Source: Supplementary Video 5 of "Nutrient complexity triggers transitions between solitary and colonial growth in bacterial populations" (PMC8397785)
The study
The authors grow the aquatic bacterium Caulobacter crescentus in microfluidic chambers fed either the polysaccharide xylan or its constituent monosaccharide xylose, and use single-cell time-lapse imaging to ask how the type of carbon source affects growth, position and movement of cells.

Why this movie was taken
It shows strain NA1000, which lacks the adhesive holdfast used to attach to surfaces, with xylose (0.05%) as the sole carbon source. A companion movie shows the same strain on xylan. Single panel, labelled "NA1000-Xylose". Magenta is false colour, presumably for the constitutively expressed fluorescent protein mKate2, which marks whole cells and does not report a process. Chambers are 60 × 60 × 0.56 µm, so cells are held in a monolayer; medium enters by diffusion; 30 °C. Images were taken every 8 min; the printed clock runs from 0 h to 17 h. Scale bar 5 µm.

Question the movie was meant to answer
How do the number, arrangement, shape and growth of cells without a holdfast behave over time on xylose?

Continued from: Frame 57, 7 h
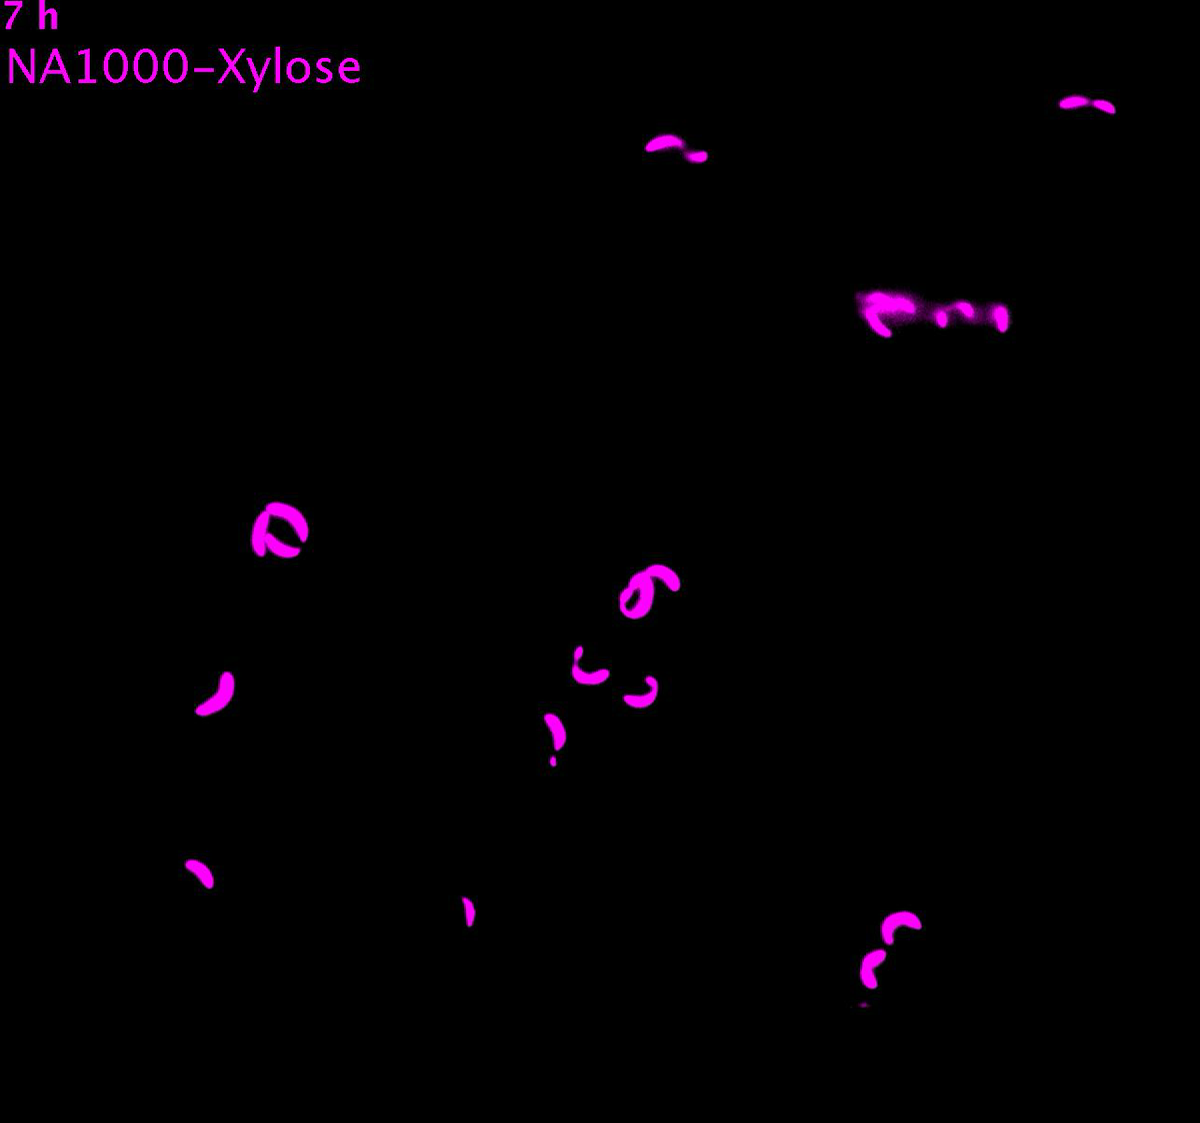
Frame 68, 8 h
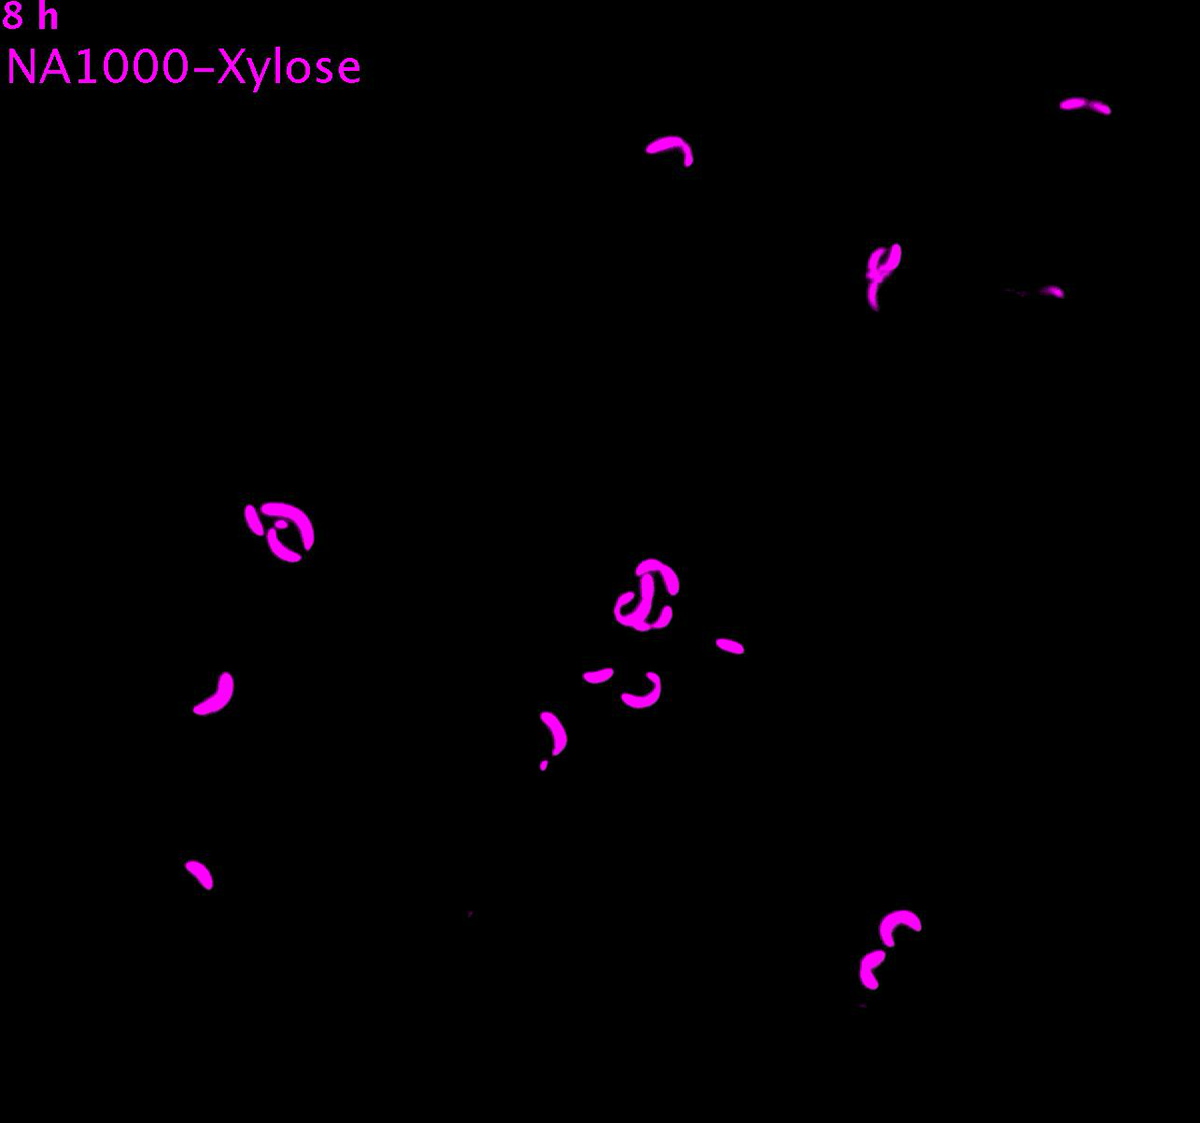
The fastest mother cells complete another round of release, while division elsewhere begins to leave small groups. The top and far-corner cells both lose their outer halves early, then lengthen again; the far-corner cell has a waist once more by 8 h, pointing to a cycle of about an hour and a half. This speed suggests xylose now supports rapid growth, at least in these cells.

Near the chamber's side, the closed ring breaks into separate cells; one swings outward, but all stay close. Mid-chamber, a small cell loses its partner at about the time a thin, bent cell appears against the upper ring and stays there. It may be that released daughter, so my claim that each division sends a daughter away was too broad. Confinement or tangling could hold these cells without holdfasts.

The clump loses its trailing cells, briefly compacts, then shrinks to a few rods. One thin single vanishes, leaving a faint dot; departure, tilting or lysis are possible. Other singles still lag.

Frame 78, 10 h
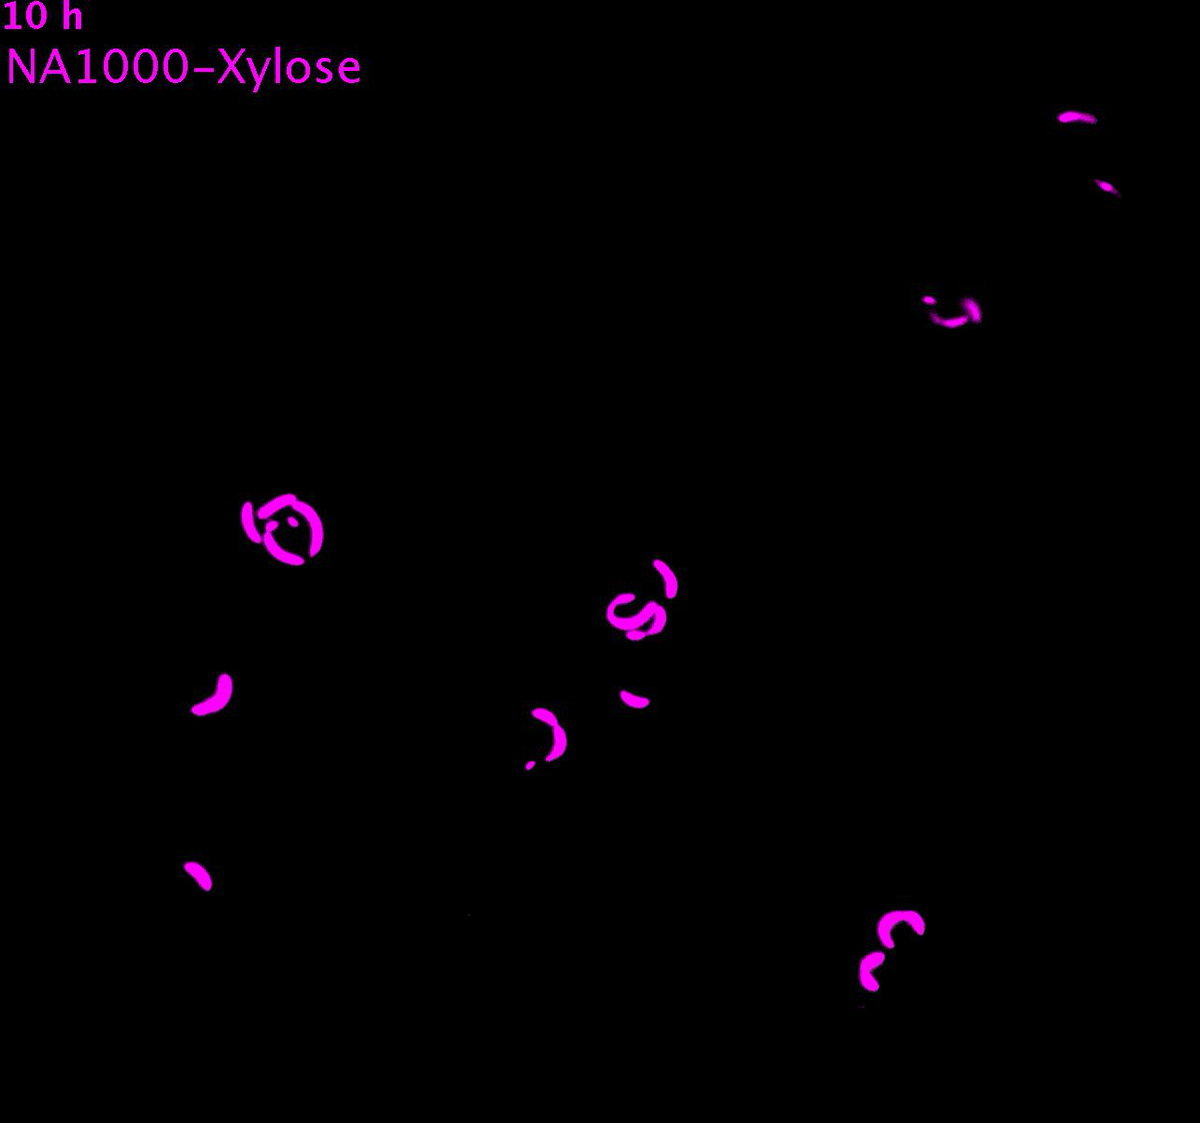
Division continues, but departures now offset it, so this group of cells is not accumulating. The far-corner mother releases its outer half at once and slowly lengthens again. The top mother constricts, loses its daughter, then disappears itself. So even a repeatedly dividing, probably stalked cell is not securely held here; without a holdfast, confinement alone seems a weak anchor.

Below the mid-chamber ring, the hooked cell divides, briefly making a trio with its small neighbour, but two of the three soon vanish. The ring first loses part of its outer arc as a lone cell appears some distance away, possibly the released daughter; later an inner rod goes too. Swimming or drifting would explain these losses, though no path was captured.

The clump remnant turns, then abruptly shifts, leaving a few dim, blurred cells, probably tilted or wobbling. By contrast, the ring near the chamber's side widens as its cells elongate, and they stay together. One late starter also resumes growth: the upper of two thick bent cells near the lower edge lengthens and begins to curl, while the lone cell near the chamber's lower side still barely grows.

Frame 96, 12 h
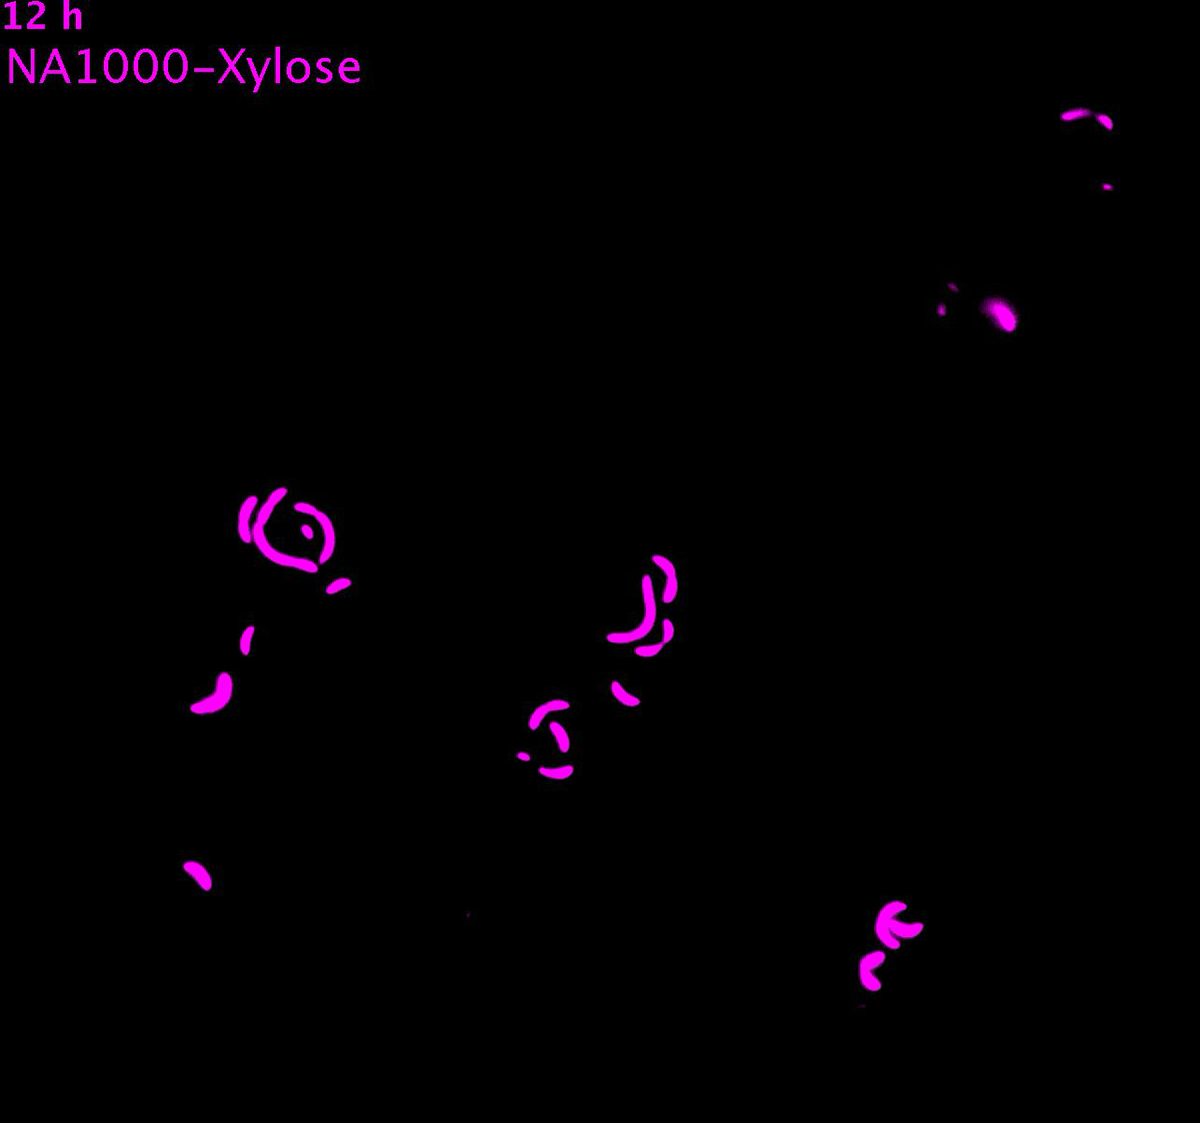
Division still feeds dispersal, but daughters differ in how far they get. The ring near the chamber's side had seemed to hold together; now its upper cell constricts and loses a part, and the ring opens. As a short end piece of its outer cell vanishes, a small cell appears just beyond and stays near an unchanging bent pair, so it may be a released daughter. The upper mid-chamber ring also opens: its hooked end separates, then is gone, leaving a J-shaped rod.

The lone cell below it grows, constricts and loses half, just as a small cell turns up between the groups and then vanishes, probably a swarmer passing through. In the group alongside, two successive separations leave all cells in place. Near the lower edge, the thick bent cell that had begun to lengthen divides for the first time, soon after 10 h; its daughter turns within minutes and lodges across it, and both stay. Retention is thus local, perhaps from shallow confinement or tangling.

The far-corner mother releases a daughter and has nearly made another, again in roughly an hour and a half. The clump is down to one blurred cell and faint specks, so dispersal is almost complete there.

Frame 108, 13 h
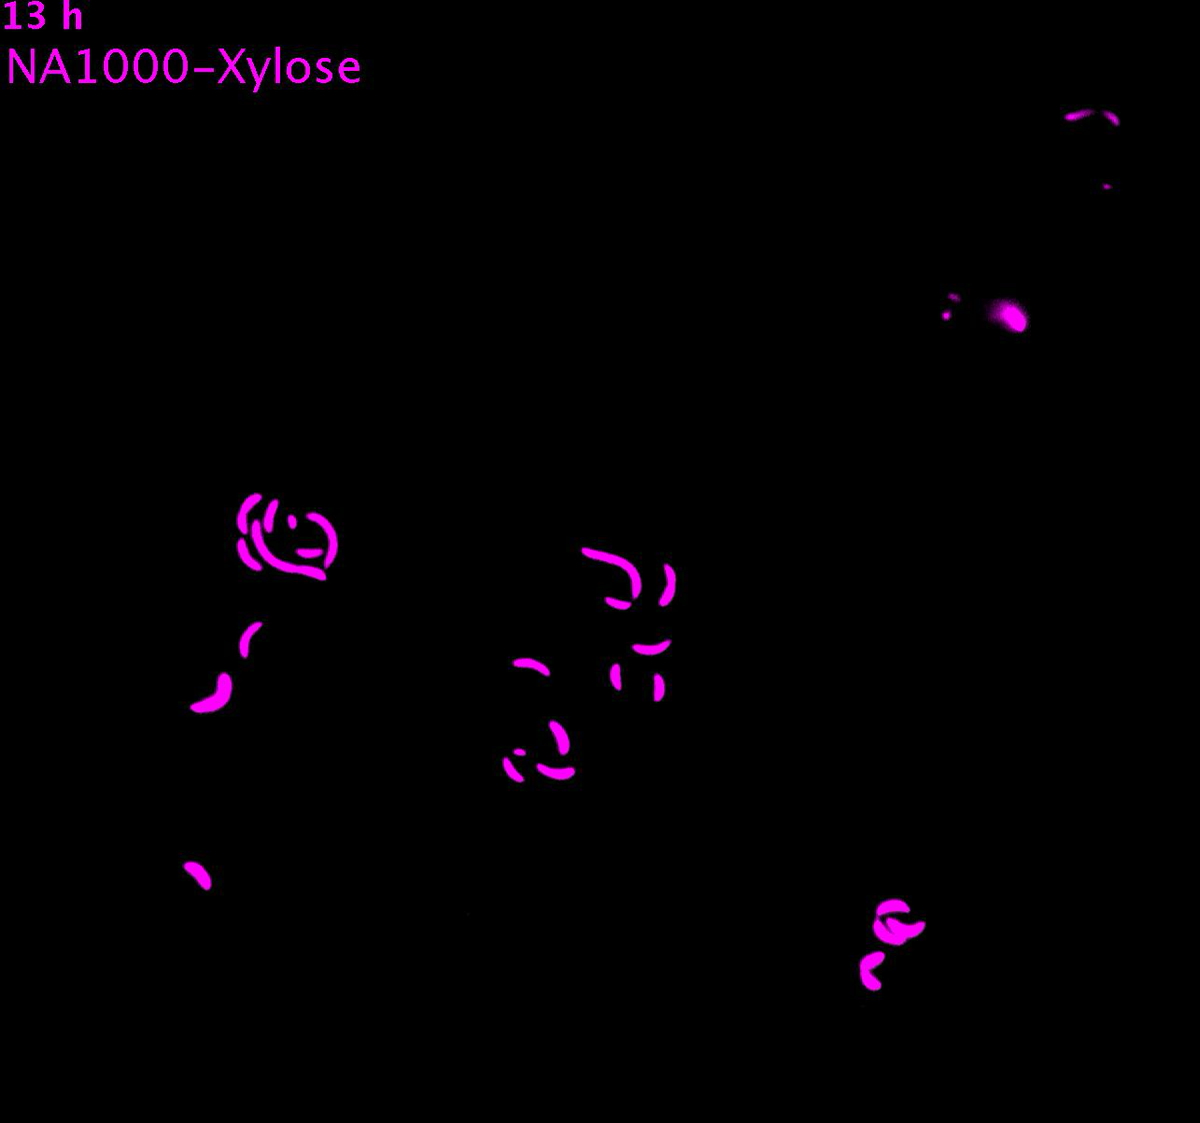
Rapid divisions continue, and whether a daughter stays now seems to depend on its surroundings as well as on the missing holdfast. In the ring near the chamber's side, the arcs constrict and shed short cells: one stays inside, another vanishes, and the small cell outside disappears as one turns up on the opposite flank. The ring still gains cells, so enclosure by curved sisters may slow escape of swarmers.

Mid-chamber groups are looser. The upper outer cell loses half just as a lone cell appears toward the clump, then vanishes, probably a departing swarmer. The J-shaped rod swings open and pinches off its lower end, which lies beside it for one step and is then gone; about an hour later the same end has regrown and is constricting again. Below it, a rod hinges and splits, both halves staying nearby. The lower group loses an arc cell as one appears between the groups, possibly the same cell displaced.

The far-corner mother releases its daughter and nearly completes another within about an hour and a half. The small cell that settled beside the unchanging bent pair has lengthened, so an arrival, possibly a former swarmer, can stay and grow here. The clump's last blurred cell persists.

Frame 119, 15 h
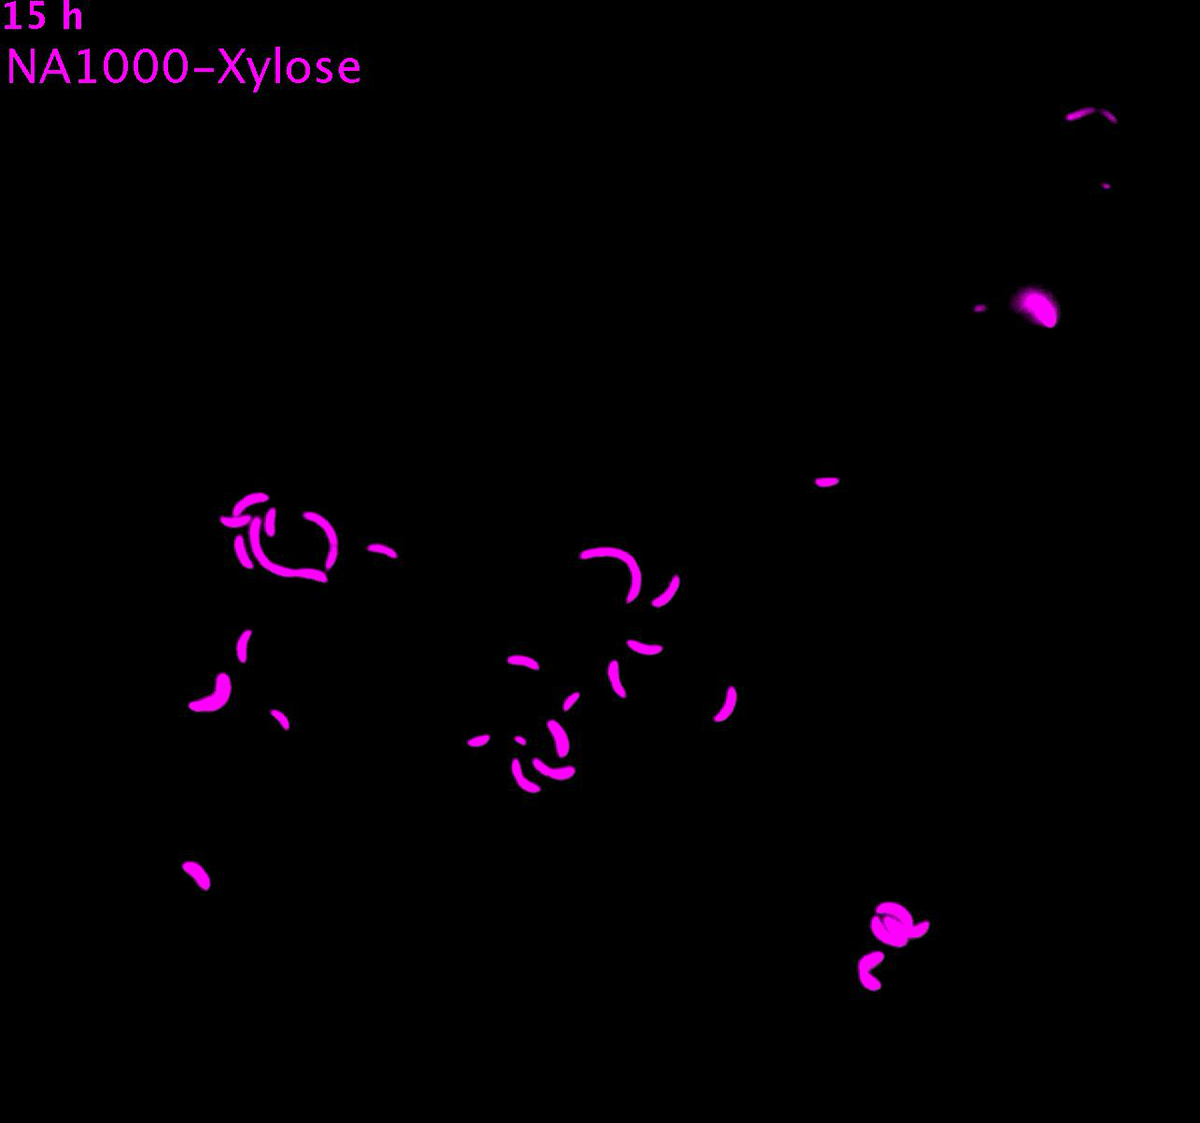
Division now seeds the surroundings as well as feeding dispersal. The cell that settled beside the unchanging bent pair grows into a hook, pinches and shortens as a small cell appears on the pair's far side. The arrival is thus probably a former swarmer that has matured into a dividing mother. A displaced mid-chamber cell also settles and lengthens.

The J-shaped rod loses its hinged lower piece, then constricts and sheds another from its opposite end. A single stalked mother normally releases daughters from one pole only, so the rod may be two unseparated sisters. Its outer neighbour and the cell below also lose halves, and single small cells then appear farther out, probably departing daughters. The far-corner mother releases and constricts again.

The side ring loses both its short inner cells as one cell appears outside, so enclosure delays escape little, contrary to my suggestion. The family near the lower edge does the opposite: its upper rods keep growing, by roughly a fifth in area, and stay tangled, while the cell below them and the bent pair barely grow. The clump's last cell drifts outward.

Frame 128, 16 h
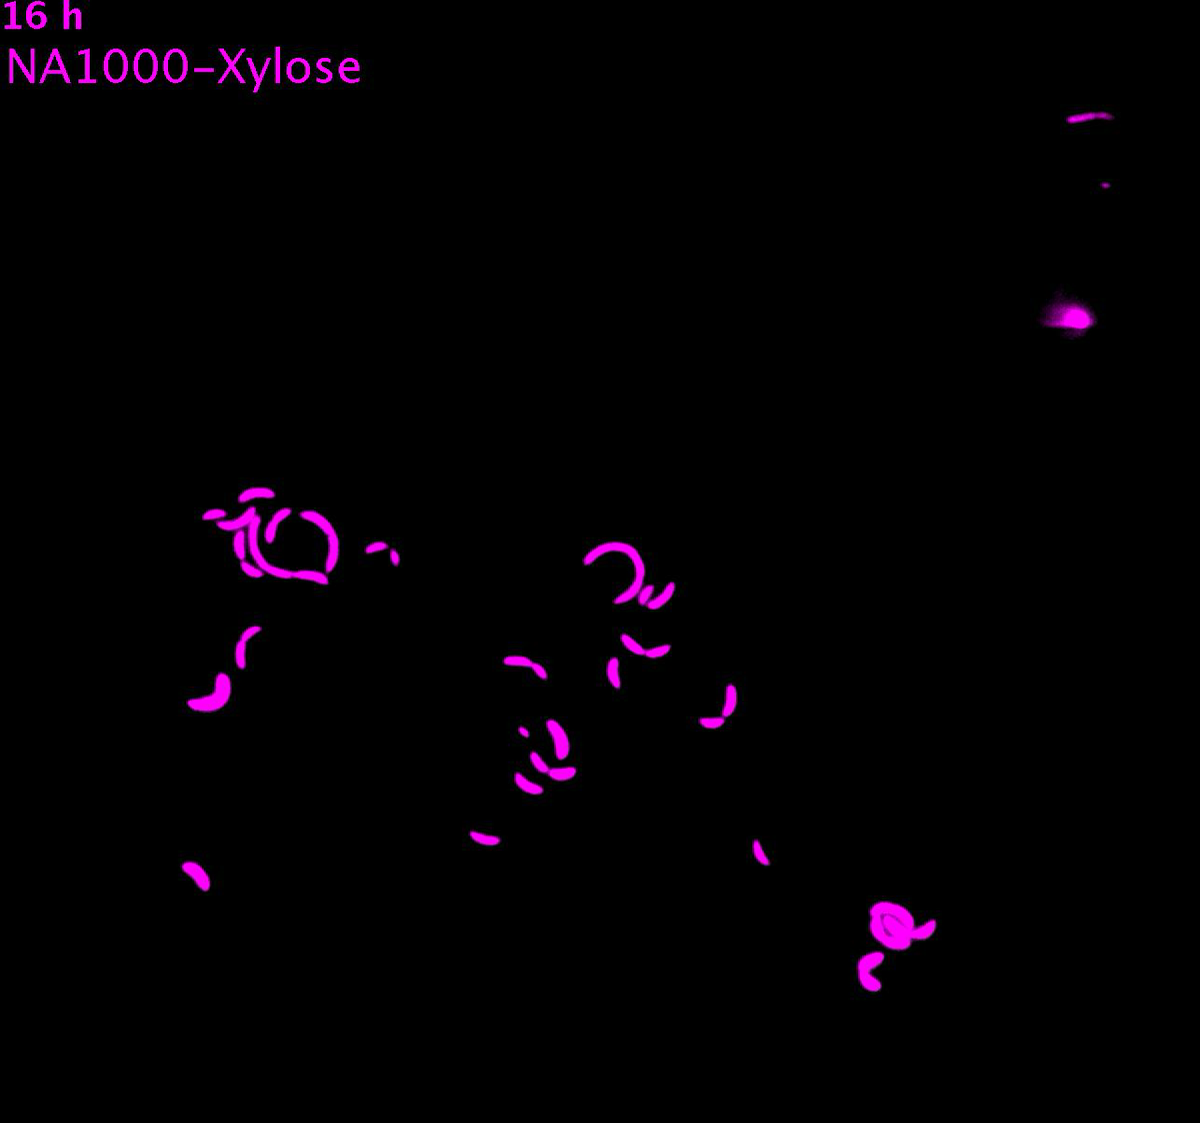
Division keeps supplying daughters, but position after birth is still unreliable without a holdfast: some settle while others leave within minutes. The displaced cell on the outer side of the mid-chamber group, which had settled and lengthened, now constricts and folds at its waist. A cell can thus move, stop and re-enter division on xylose, as expected of a former swarmer that has become stalked.

The J-shaped rod pinches off its free end, which lingers for over half an hour before vanishing. Its outer neighbour also divides, but that daughter swings inward and lodges between the two. Below, a rod's released half shifts away and is then gone, probably by swimming. Another small cell drifts from the lower group over a few steps, then stops.

The small cell beyond the bent pair disappears, so that seeding was brief, although its probable mother regrows into a hook. The far-corner mother releases its daughter early and lengthens again. Near the lower edge, the tangled upper rods thicken into a tighter knot as they grow, whereas the single cell below them changes little.

